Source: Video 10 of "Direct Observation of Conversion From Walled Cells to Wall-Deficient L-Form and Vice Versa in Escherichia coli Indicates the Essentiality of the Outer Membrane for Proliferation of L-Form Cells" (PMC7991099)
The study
The authors use a microfluidic device to film E. coli while cell wall synthesis inhibitors are added or removed in hypertonic (sucrose, Mg2+) medium, and test what the outer membrane does in L-form cells, which are cells living without a complete wall.

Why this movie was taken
To test the outer membrane during the change from walled cells to L-form. Wild-type cells (BW25113) are trapped under a 0.7 µm ceiling with penicillin G (PenG, blocks wall cross-linking), under anaerobic conditions (N2). CHIR-090, an inhibitor of LpxC and so of outer membrane (LPS) synthesis, is added 1.5 h after PenG; the label at top right changes from −CHIR-090 to +CHIR-090. Single panel, phase contrast, no fluorescent marker. The paper describes dark square-like structures in this device as braces of the plate, not cells. One frame every 10 min; the printed clock (h:min) runs from 00:00 to 04:00. Scale bar 5 µm.

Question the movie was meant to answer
What happens to the shape, surface and fate of PenG-treated cells before and after CHIR-090 is added?

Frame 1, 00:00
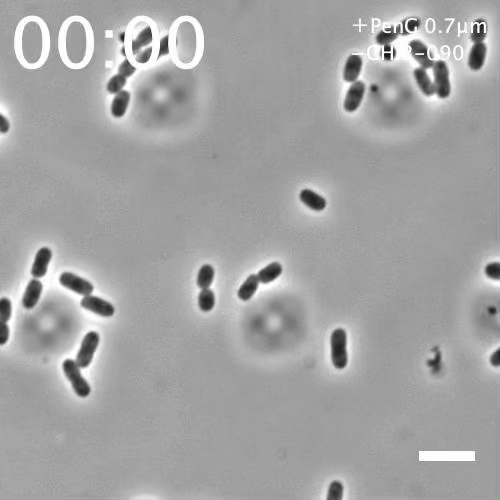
These *E. coli* cells still have a load-bearing wall: nearly all are smooth, straight-sided rods about 2 to 4 µm long, evenly phase-dark, with no bulges, blebs or pale ghosts. Their envelope has three layers: an inner membrane that holds in the cytoplasm, a thin peptidoglycan mesh that sets the rod shape and resists turgor, and an outer membrane whose outer leaflet is LPS. Many cells sit end to end in pairs, and the longest isolated rod is slightly pinched at mid-length, so the population was probably growing and dividing until now.

PenG blocks the transpeptidases that cross-link new peptidoglycan. In other work, hydrolases keep opening the mesh, so growing cells split or bulge where the wall fails. The label already reads +PenG, but no such damage shows, as expected if exposure has just begun and the old wall still bears the load. Sucrose lowers the osmotic pressure difference across the envelope and Mg2+ bridges neighbouring LPS molecules, which should help wall-less cells survive. The absence of oxygen probably limits oxidative damage.

The outer membrane may then be carrying load the wall once bore. CHIR-090, not yet added, will test this by stopping LPS synthesis while the cells try to expand.

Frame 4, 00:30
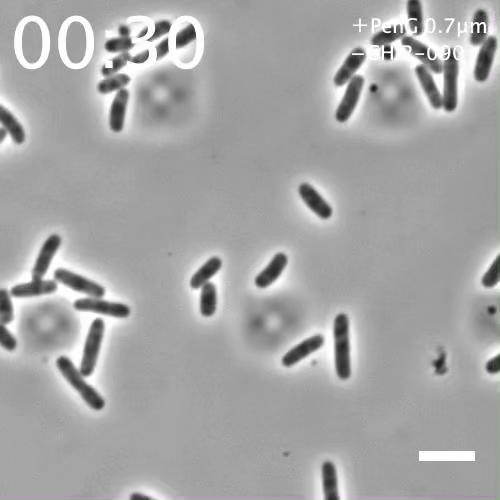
The cells keep growing after PenG arrives, but almost all of that growth goes into length. The longest isolated rod extends from about 3.6 to 5.8 µm in 30 min and the lone rod above it by roughly half, with little change in width. Their walls are therefore still cylindrical and holding: no cell shows a bulge, bleb or pale ghost.

The trackable cells do not divide. The rod that was pinched at mid-length has lengthened by about 60% without splitting, and another still carries a shallow waist. The end-to-end pairs pivot or come apart, one by 00:10, which is probably the last attachment of already divided daughters giving way.

Elongation without division fits PenG inhibiting PBP3 (FtsI), the septal transpeptidase, while side-wall synthesis continues for now. In other work, blocking PBP3 makes filaments (PMC8372035). However, 30 min is under one doubling at these rates, so some cells may simply not have been due to divide.

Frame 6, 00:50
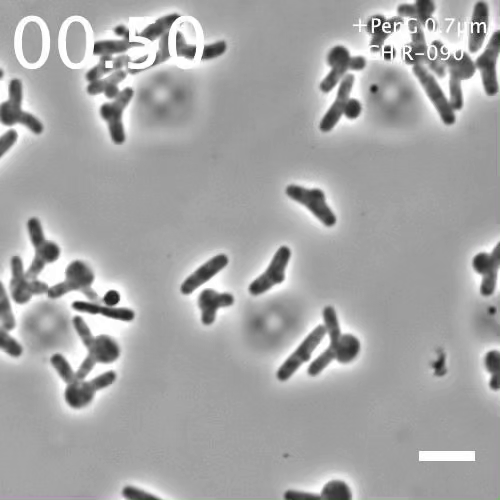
The PenG-weakened walls now fail, in most cells near mid-length and on one side. Bulges appear in a few cells by 00:40 and in most by 00:50. The longest isolated rod goes from intact to folded, with a smooth bulge over 2 µm wide, within 10 minutes. Two nearby cells show only small bumps, and a few rods are still straight and lengthening.

Each bulge sits outside the bend, so the wall probably splits on one flank while the opposite side acts as a hinge, and turgor pushes membrane and cytoplasm through. The mid-cell position strengthens the case for blocked PBP3: hydrolases probably keep cutting at the division site without repair. The arms keep their rod shape, so old wall persists there.

The bulges stay phase-dark and no clear ghosts appear, so inner membranes are still holding cytoplasm, probably with outer membrane support. One rod has become thinner and denser beside a dark sphere, perhaps by losing volume into it.

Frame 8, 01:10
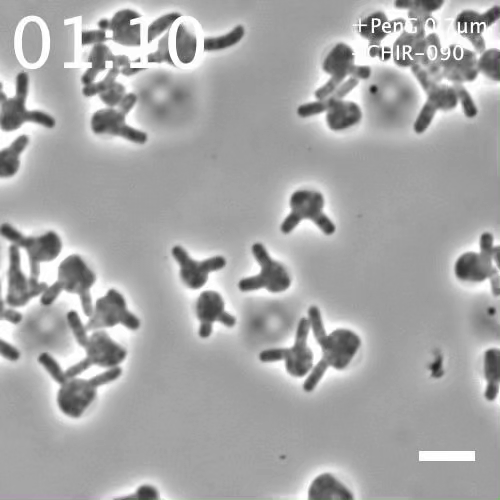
The cells now put most of their growth into the wall-free bulges rather than into rod length. The longest isolated rod's bulge widens from just over 2 to about 3.3 µm in 20 min, while its two arms keep their width and do not clearly shorten, so it is probably adding new membrane and cytoplasm, not just emptying the arms. Nearby rods that were straight at 00:50 are folded by 01:00 and bulging at mid-length too, consistent with PenG reaching each cell's division site at a different stage.

The larger bulges turn mottled and angular, probably because the 0.7 µm ceiling flattens them and their soft envelope no longer sets a shape. Some show a faint pale rim, perhaps periplasm where the outer membrane has lifted off. A few arms are paler, so cytoplasm may be withdrawing there.

The thin, dense rod regains width and bulges itself, so its shrinkage was reversible. The sphere beside it is paler and larger at 01:00 and no longer separate at 01:10, when the rod's enlarged body fills its place, so it was probably a bulge from the same cell that has merged back. No clear lysis appears while LPS synthesis is uninhibited.

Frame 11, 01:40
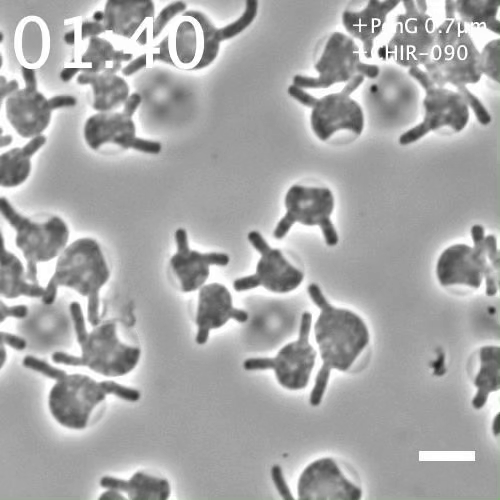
The bulged cells now show that inner and outer membranes can separate. Faint rims seen earlier open by 01:20 to 01:30 into pale crescents, each bounded by a thin arc that continues the cell's round outline while the dark cytoplasm curves inward. This supports the earlier guess of swollen periplasm under a lifted outer membrane. Possibly the envelope expands faster than the cytoplasm, or periplasmic solutes draw in water; phase contrast cannot separate these.

The bulges keep growing: that of the longest isolated rod reaches about 4.5 to 5 µm across. Their cytoplasm becomes mottled with pale spots, perhaps inner-membrane folds or vacuoles. Persisting rod-shaped arms show that wall loss is still incomplete.

One crowded, angular cell loses its dark contents between 01:20 and 01:30, leaving a faint remnant, so PenG alone can cause lysis here. It is the cell that had turned thin and dense at 00:50, so it had probably already been damaged. CHIR-090 is first labelled at 01:40, after the crescents formed. It cannot explain their onset, and similar crescents form in the study's PenG-only movies. No distinct response to it is visible yet.

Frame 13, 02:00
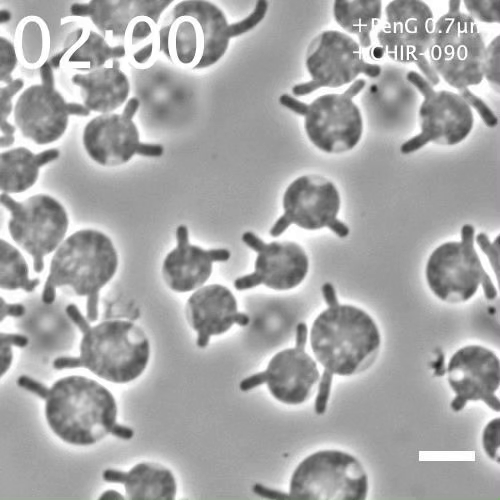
The bulges are now filling out: cytoplasm and inner membrane expand into the space beneath the lifted outer membrane. Most pale crescents have narrowed since 01:40, some already by 01:50, and many angular bodies have become nearly round. The longest isolated rod's body reaches about 6 µm across but keeps a thin crescent. If the crescents are swollen periplasm, the earlier imbalance has reversed, with cytoplasm growing faster than the outer membrane, as expected if CHIR-090 limits LPS supply. The study's other movies support that reading. With PenG alone, crescents persist or enlarge and bodies become lobed rather than round over the same hours. When CHIR-090 is added to established L-forms, their periplasmic spaces shrink and their narrow lobes fill out within about an hour.

The outlines still enlarge, so any block has not stopped surface expansion; spare membrane and LPS already made may be supplying it. One cell's arm shortens by roughly half as its body widens, probably because the bulge absorbs the arm's envelope and contents. In several cells a crescent shrinks to a rounded pale pocket at the rim, perhaps periplasm held in an inner-membrane fold. I see no new clear lysis, so these cells tolerate the first 20 min of labelled exposure.

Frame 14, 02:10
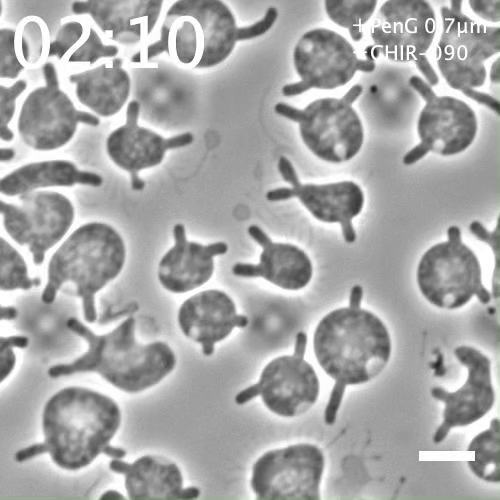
Some cells abruptly lose their round shape, probably because the outer membrane ruptures and no longer holds the soft inner-membrane body under tension. Within 10 min, one round body becomes a wedge, another a curved, C-shaped mass, and a third a lobed body with a deep notch. The crescents or pale pockets these cells had at 02:00 are gone, and both the C and the notch open on the side that had carried the pocket, as if the envelope gave way there and periplasm escaped. Their contents stay phase-dark, so this is not whole-cell lysis.

Faint discs and threads lie beside some altered cells, including a smaller body that now has a third projection; these are probably shed envelope. The third projection could be cytoplasm squeezed through a break.

Other cells stay round: the longest isolated rod's body grows to nearly 7 µm, and its crescent becomes a pocket indenting the cytoplasm. Rupture after 30 min of labelled CHIR-090 fits growth outrunning LPS supply, with weaker cells failing first. Irregular shape alone would not show this, because PenG-only L-forms in the same device also become lobed at about this time. They do so gradually, keep their crescents and shed no comparable threads.

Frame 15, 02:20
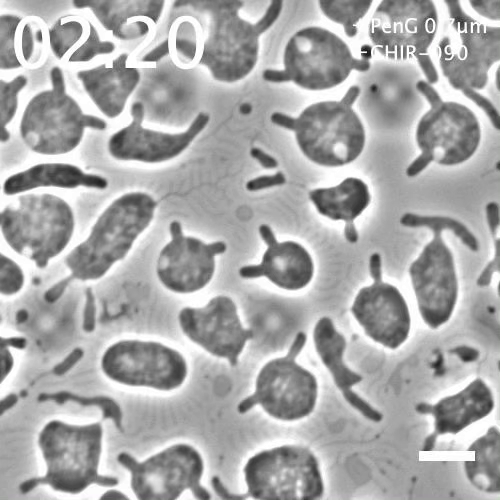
The loss of round shape spreads to many cells, and the released bodies now deform enough to divide. The longest isolated rod's body, nearly 7 µm wide at 02:10, appears to have split into an angular ovoid carrying one arm and a narrow mass carrying the other. Together they cover roughly its former area, so this looks like fission with little loss of contents. If the outer membrane had been holding the inner membrane round, its rupture would free spare membrane for lobing and pinching. PenG-only L-forms also lobe and divide in this device, so fission itself is not a sign of CHIR-090.

Fine threads and ripples now cover much of the space between cells, far more than at 02:10, probably envelope left behind by many bodies. Arms also come away. The wedge-shaped cell sheds two, which stay phase-dark and so probably resealed, while its body becomes smaller and denser. In another cell the arms realign into one curved rod, with the body hanging from a thin neck, which supports the hinge at the wall split.

Several cells remain round, most still with pale pockets. The spread 40 min after labelled CHIR-090, together with the threads, strengthens the case for outer membrane failure, though unevenly across cells. I see no clear whole-cell lysis.

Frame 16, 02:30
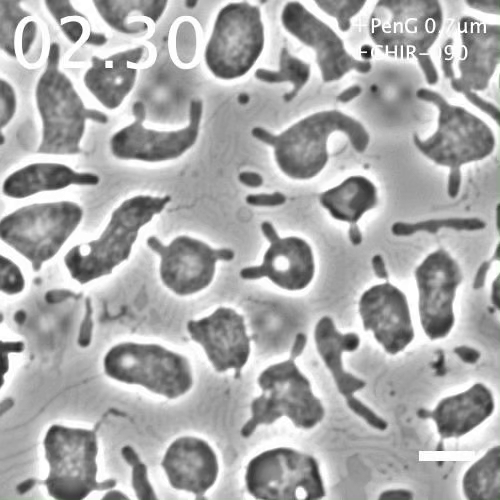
The outer membrane failure now reaches most of the remaining round cells, and in two more of them the break seems to start at the periplasmic pocket. One body with a pocket near its rim opens there into a C, curling around a pale, thin-edged sphere that may be escaping periplasm in a membrane bleb. Its neighbour loses its pocket and gains a deep notch with a pointed flap on the same side. This supports the pockets being periplasm-filled folds, where the cytoplasm gives the outer membrane no backing.

Freed bodies keep dividing. A round cell has apparently split into a long mass and a small, three-pronged piece, each with one arm. The body on a thin neck has left its rod, which straightens, as expected once a bulge stops prying the wall hinge open. Several arms detach but stay phase-dark.

At least two armed cells remain round, one with a brighter central pocket. I see no clear whole-cell lysis, so most inner membranes probably stay intact when the outer membrane fails, and reseal where a piece pinches off.

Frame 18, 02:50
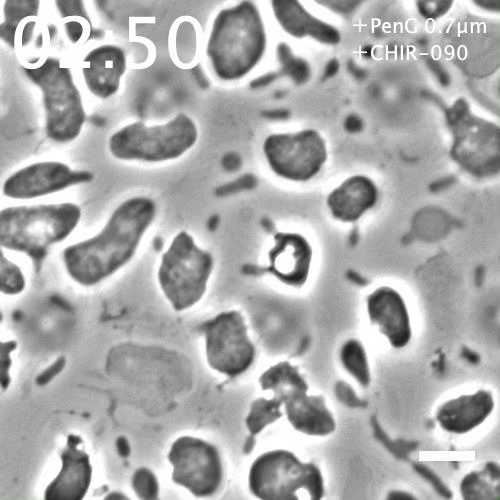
Whole-cell lysis now appears: in some cells the inner membrane fails too. An ovoid body with a rim pocket becomes notched and spotted at 02:40, then by 02:50 is a pale ghost that keeps roughly its old area. The elongated body that had hung from its rod by a thin neck also goes from dark to ghost within 10 minutes. The rod it left swells again at mid-length and turns pale, so it has probably leaked contents through its old wall break.

One cell seems to leave its envelope with its contents. A small dark bud enlarges from about 1.5 to 2.7 µm while its parent pales, then separates as a dense teardrop, leaving faint scraps. This fits an inner-membrane body squeezing through a breach and resealing.

One of the last armed round cells turns angular and loses its arms. The other's cytoplasm condenses around a greatly enlarged pocket, and the cell loses about a third of its area between 02:40 and 02:50. Many freed bodies stay dark, so outer membrane failure raises the risk of lysis without making it inevitable. CHIR-090 is the likely cause: PenG-only fields in this study show only scattered ghosts at this time and stay full of dark, enlarging cells. In other work, walled cells given CHIR-090 grow for almost 2 h before lysing (PMC10998244), so cells without a complete wall may fail sooner.

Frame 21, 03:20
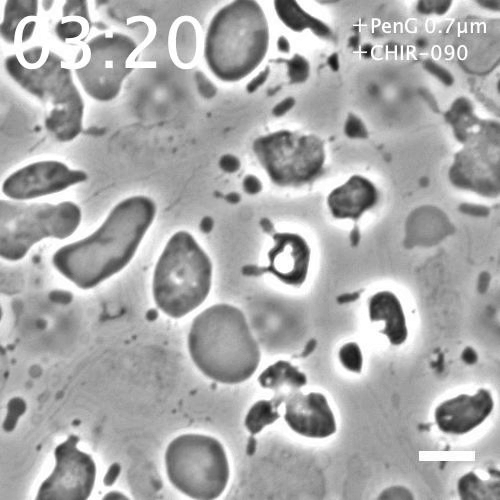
The freed bodies now take two courses: some swell and lose density, while others shrink and become denser. Between 02:50 and 03:00 one angular body becomes a smooth, pale, nearly round mass with half again its former area, and it reaches about 1.7 times by 03:20; several others round up and pale too. This is too fast for growth while density falls, so water is probably entering through a leaky inner membrane that still retains large molecules, smoothing out spare folds. The bean-shaped body pales inside a dark rim, perhaps around a large vacuole.

Other bodies lose volume instead. The teardrop shrinks by about 40%, and the ovoid half of the longest rod's cell by about a quarter into a dense comma, so they are probably losing water.

Lysis continues: the notched body is a ghost by 03:00, and a pocketed cell that stays dark through 03:10 is a faint disc at 03:20. Detached arms also lose their rod shape, one bulging at its end and another breaking into dark spheres, so old wall is failing too. The condensed armed cell barely changes, so it is probably inactive; dark contents do not prove viability.

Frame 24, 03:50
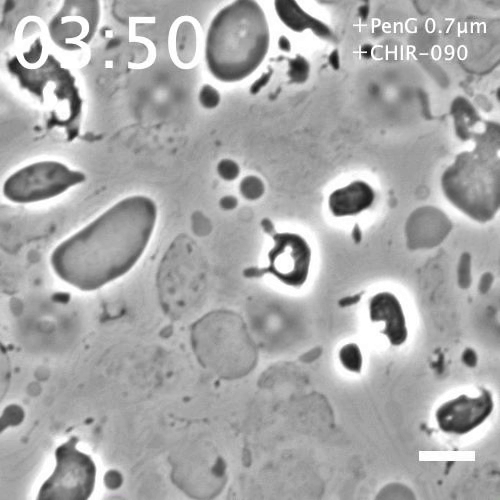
Lysis now removes many of the remaining bodies, and the swollen ones burst as expected if a leaky inner membrane lets water in until it fails. The smooth body next to the spotted ovoid stays intact through 03:40, then is a ghost by 03:50 with a slightly smaller outline, so its membrane was probably stretched and recoiled as contents escaped. Another large round body also becomes a ghost by 03:50. The bean-shaped body swells by about a quarter and fills in its concave side.

Smooth swelling is not required: the spotted ovoid and the dark three-lobed cluster are ghosts by 03:30. All three lobes and at least one arm pale together, which suggests a shared cytoplasm and cautions that some earlier "fissions" may have been incomplete.

Small fragments round into spheres, probably losing residual wall. One lobed cell collapses into a ragged, dense mass between 03:40 and 03:50. The condensed armed cell, the dense comma and the teardrop now hold nearly constant size, so they are probably inert rather than resistant.

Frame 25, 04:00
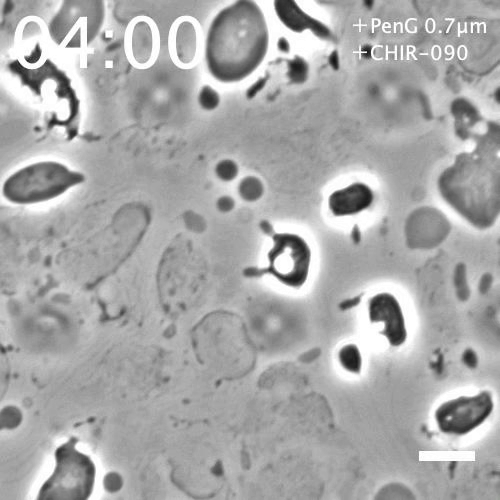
The bean-shaped body now bursts, completing the swelling and paling it began earlier. It is smooth and continuous at 03:50; by 04:00 its dense rim has gone, leaving a narrower ghost with a thin edge along one flank and a fainter, broken one opposite. The lost rim was too thick to be membrane alone, so it was probably cytoplasm around a large vacuole, though phase shade-off can also pale the centre of a wide body. The body that lysed by 03:50 fades further, as expected if contents keep leaking out through an open membrane.

An angular body still attached to a lobed mass keeps enlarging by roughly a tenth, so water is probably still entering it. The tailed ovoid, the condensed armed cell, the dense comma and most small spheres barely change.

After 2 h 20 min of labelled CHIR-090, I see no clearly proliferating L-form, and dark cytoplasm covers less than half the area it did at 02:20 to 02:30. In this study's PenG-only fields at the same clock time, cells are still dark and elongated or branched, and most of that cover remains. Prolonged PenG alone therefore does not explain the collapse, and the outcome fits outer membrane synthesis being needed for the walled-to-L-form change.

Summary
The peptidoglycan wall sets the rod shape and resists turgor, while the outer membrane encloses the periplasm and probably shares the load. At 00:00 the cells are smooth rods. PenG blocks cross-linking, and until about 00:30 they elongate, with no division among the trackable cells. From 00:40 to 00:50 the wall gives way, usually near mid-length on one side, and cytoplasm bulges out between two persisting rod-shaped arms. The bulges grow from about 3 µm at 01:10 to nearly 7 µm at 02:10 in one tracked cell. Pale crescents, probably swollen periplasm, open by 01:20 to 01:30.

CHIR-090 is first labelled at 01:40. By 02:00 the crescents narrow, many to rim pockets, and the bodies fill out and become round, probably because cytoplasm now grows faster than outer membrane. From 02:10 they turn angular, notched or lobed, shed threads and arms and appear to split, probably because the outer membrane ruptures. Inner membranes mostly hold until whole-cell lysis becomes common from 02:40 to 02:50. Surviving bodies swell and burst, or shrink and become dense and static. By 04:00 ghosts, small spheres and a few dark bodies remain, and dark cytoplasm covers less than half its peak area.

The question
The movie answers this largely, with help from the study's other movies. Before CHIR-090, PenG-treated cells become large, smooth, mostly intact bulged bodies with arms (01:10), with one clear lysis (01:20 to 01:30), in a cell that had already turned thin and dense. After it, they round up (02:00), lose their round shape and arms (02:10 to 02:30), fragment, and many lyse (02:50 to 04:00); I saw no clearly proliferating L-form.

PenG-only movies in the same 0.7 µm device show which changes to credit to the inhibitor. Without it, cells also become lobed and divide, but crescents persist or enlarge, no comparable thread web forms, and the field is still full of dark, elongated or branched cells at 04:00, with only scattered ghosts. Lost periplasmic space, shed threads and widespread lysis are therefore the likely CHIR-090 effects; irregular shape and fission alone are not. This fits continued outer membrane synthesis being needed to keep expanding wall-deficient cells intact. The controls are separate runs with different timing, and there is no membrane marker, so outer membrane rupture is still inferred from shape and shed material.

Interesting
1. Periplasmic pockets may mark where the envelope breaks. Two bodies at 02:10 and two at 02:30 open or notch on the side that carried a pocket. Confidence is moderate for the pattern, low for the cause, from few cells. Periplasmic and outer membrane fluorescent markers, filmed every few seconds, would show whether breaks start there more often than chance.

2. Bodies that lose their round shape appear to split by 02:20 to 02:30 without clear loss of contents; in one, the two pieces together keep roughly the parent's area. Spare inner membrane may allow division without wall or division machinery. Confidence is moderate for the shape change but low for complete fission, because a three-lobed cluster paled together at 03:30. Photobleaching cytoplasmic GFP in one lobe would test separation, and FtsZ depletion would test the mechanism.

3. Bodies take two late courses. Some swell to about 1.4 to 1.7 times their area, pale and burst. Others condense and then stop changing: the armed cell with a bright cavity loses about a third of its area by 02:50, and a teardrop and a dense comma shrink until about 03:20. The second group may have lost energy or turgor before lysis. Confidence is moderate for the pattern, low for the cause. Membrane-potential and permeability dyes, followed by drug washout, would test which can recover.

